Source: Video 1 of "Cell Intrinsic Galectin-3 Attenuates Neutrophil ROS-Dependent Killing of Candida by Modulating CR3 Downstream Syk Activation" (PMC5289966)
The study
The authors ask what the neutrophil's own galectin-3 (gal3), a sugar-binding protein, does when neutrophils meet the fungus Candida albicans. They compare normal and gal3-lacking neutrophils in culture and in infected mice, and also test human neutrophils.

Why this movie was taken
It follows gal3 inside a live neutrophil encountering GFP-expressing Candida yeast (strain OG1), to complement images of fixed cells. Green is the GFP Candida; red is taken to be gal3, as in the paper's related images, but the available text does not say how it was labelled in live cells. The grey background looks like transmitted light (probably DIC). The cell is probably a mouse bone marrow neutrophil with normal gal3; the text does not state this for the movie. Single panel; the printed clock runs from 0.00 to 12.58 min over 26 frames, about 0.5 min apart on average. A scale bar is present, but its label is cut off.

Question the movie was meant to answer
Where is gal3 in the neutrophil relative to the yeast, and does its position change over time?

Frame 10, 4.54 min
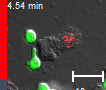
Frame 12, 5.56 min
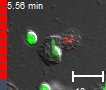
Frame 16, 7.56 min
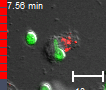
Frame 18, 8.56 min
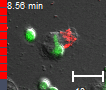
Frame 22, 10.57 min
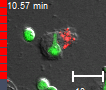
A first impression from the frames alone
Protrusions may alternate between two sides of the captured fungus, about every 2 min. The earlier notes treat each veil, lobe and ruffle as a separate event. Read in order, the lower flank raises a fold or lobe at 6.06-6.56, 8.06 and 10.07 min. Between these, activity shifts to the upper or leading side: a bright upper edge at 7.06 min and a ridged sheet at 8.56-9.07 min. The front is a smooth dome from 10.57 min. This is seen in the frames, but there are only about three cycles sampled every 0.5 min, and DIC shading favours some edges. Excitable actin waves and phagocytic cups that repeatedly try to close are known in phagocytes. My inference is that a circulating or alternating actin wave closes the cup in several attempts and stops once the fungus is enclosed. Random ruffling could give the same sequence.

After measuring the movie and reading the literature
Neutrophil edge bulges three times beside captured yeast
In one filmed neutrophil holding one sprouting yeast, the edge beside the yeast bulged out and drew back three times, about two minutes apart, but three bulges filmed every half minute cannot show a true rhythm, a side-to-side alternation or an actin wave.

What cannot be tested comes first. The proposed cause, an actin wave that tries several times to close around the fungus, needs an actin label, images every few seconds, a marker of closure and more cells. This movie offers one neutrophil, one captured fungus, DIC images every 30 s, and the paper has no second movie.

What is seen: after drift correction the neutrophil's lower flank, beside the yeast body, bulges at 6.06, 8.06 and 10.07 min, each time less. The peaks fall on the same frames at all 16 outline settings, against a jitter of about 0.3 px in later quiet frames. The edge draws in closely to the yeast at 7.06-7.56 and 9.07-9.57 min. Two details soften this: the edge afterwards settles nearly as far from the yeast as at the second and third peaks, and a tiny fourth rise appears at 12.07 min in most settings.

The alternation is weaker. A bright upper edge appears in both gaps, but a clear outward bulge in only one, at 9.07 min. Flank and upper outlines oppose each other (r=-0.68), but the strength varies with settings, is unremarkable when all distant parts of the outline are compared (p=0.81), and is absent in brightness and at the leading edge.

The rhythm is undecided. The flank alone favours a two-minute repeat (p about 0.01), but it was chosen after looking. A search of all edges gives p=0.23-0.27, yet the same search misses most planted perfect rhythms, so it does not count against one. Two equal gaps arise in 21% of arrangements of three peaks. Neutrophil pseudopods grow in about 5 s, so slow sampling may itself make a false beat.

The plainest account is continued ordinary ruffling around an already covered fungus. The same cell pushes out shifting lobes before capture, and in every frame from 11 on the fungus lies within the cell's outline. A stiff germ tube shifting inside the cell may contribute. Both are inference. "Stops once the fungus is enclosed" is unsupported, since closure is never seen.

Alternating pseudopods in Dictyostelium, competition between pseudopods in neutrophils, and actin rings with a 166 s period in macrophages are in print. What is left as new is a small description of one cell. The source text and its Figures 1, 2 and 10 and supplement text do not describe it; the Figure S1 picture could not be opened. It is a modest lead for faster actin imaging.

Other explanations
1) Alternating or circulating actin wave, or repeated closing attempts that stop at closure (about 0.10). For: equal gaps, bright upper edge in both gaps, decline; oscillating actin rings of 166 s period in macrophages on a flat phagocytic target are described. Against: no actin label, no travelling signal resolved, 1 of 2 gaps with a clear upper bulge, leading edge not opposed, anti-phase p=0.81 over all sector pairs; closure never seen.
2) Mechanical repositioning of the fungus (about 0.15). For: the yeast body shifts about 4 px down and right between frames 14 and 15, and the germ-tube axis goes from 110 to 67 degrees by frame 26. Against: no 2 min cycle in its motion from frame 16.
3) Measurement artefact of DIC shading, focus or low contrast (about 0.10 overall; higher for the upper side, low for the flank). For: shading favours upper and right edges, low contrast notches the upper outline, and debris contrast hints at a link (r=-0.60, p=0.07). Against: flank peaks survive all settings.
Also, not exclusive: aliasing. Published neutrophil pseudopods grow for a mean of 5.1 s, so 30 s sampling could create an apparent 2 min period.

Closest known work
Nearest: PMC2668753 (opened by passages): Dictyostelium split pseudopods alternate right/left about three times as often as not. Same: side-to-side order. Differs: migration, interval about 15 s, no prey.
PMC7725310 (opened by passages): in neutrophils and Dictyostelium an extending pseudopod inhibits the start of another; neutrophil growth time 5.1 s. Differs: seconds, no phagocytosis.
PMC12111861 (review, passages): actin rings in macrophages on a flat phagocytic target oscillate with 166 s period; confined Dictyostelium switch surfaces every 2-5 min. Differs: actin label, flat target, other cells.
PMC13117700 (passages): a macrophage with two opsonised needles switches extension between them. Differs: two targets.
PMC3809565 (passages): live neutrophil engulfment of C. albicans, total times; no edge cycles in passages read.
PMC3551912 (passages): neutrophil engulfment of zymosan in about 78-125 s; no alternation in passages read.
PMC3310873, PMC8585483, PMC9917157: abstracts in searches only.
LEFT AS NEW: only three declining flank bulges beside one germ-tube Candida in one neutrophil; no mechanism.

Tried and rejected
All-sector search for a rhythm as a test against it: planted rhythms were found in only 16-20% of trials, so it cannot decide. Anti-phase as a finding: the flank-upper pairs are the most negative in the outline, but p=0.81 over all distant pairs; power of that test not measured. Brightness as a measure of alternation: r=0.04 between flank and upper, no lag-4 rhythm on the flank. Focus wobble at the same period: hinted by debris contrast, not significant on unshifted pixels (p=0.07). Leading edge as opposite partner: none. Fungus outside the outline as a sign of an open cup: none, but projection cannot date closure. Pre-capture frames as a period control: only eight, with the cell migrating, so only shifting lobes can be stated. First debris-tracking window too small, replaced.

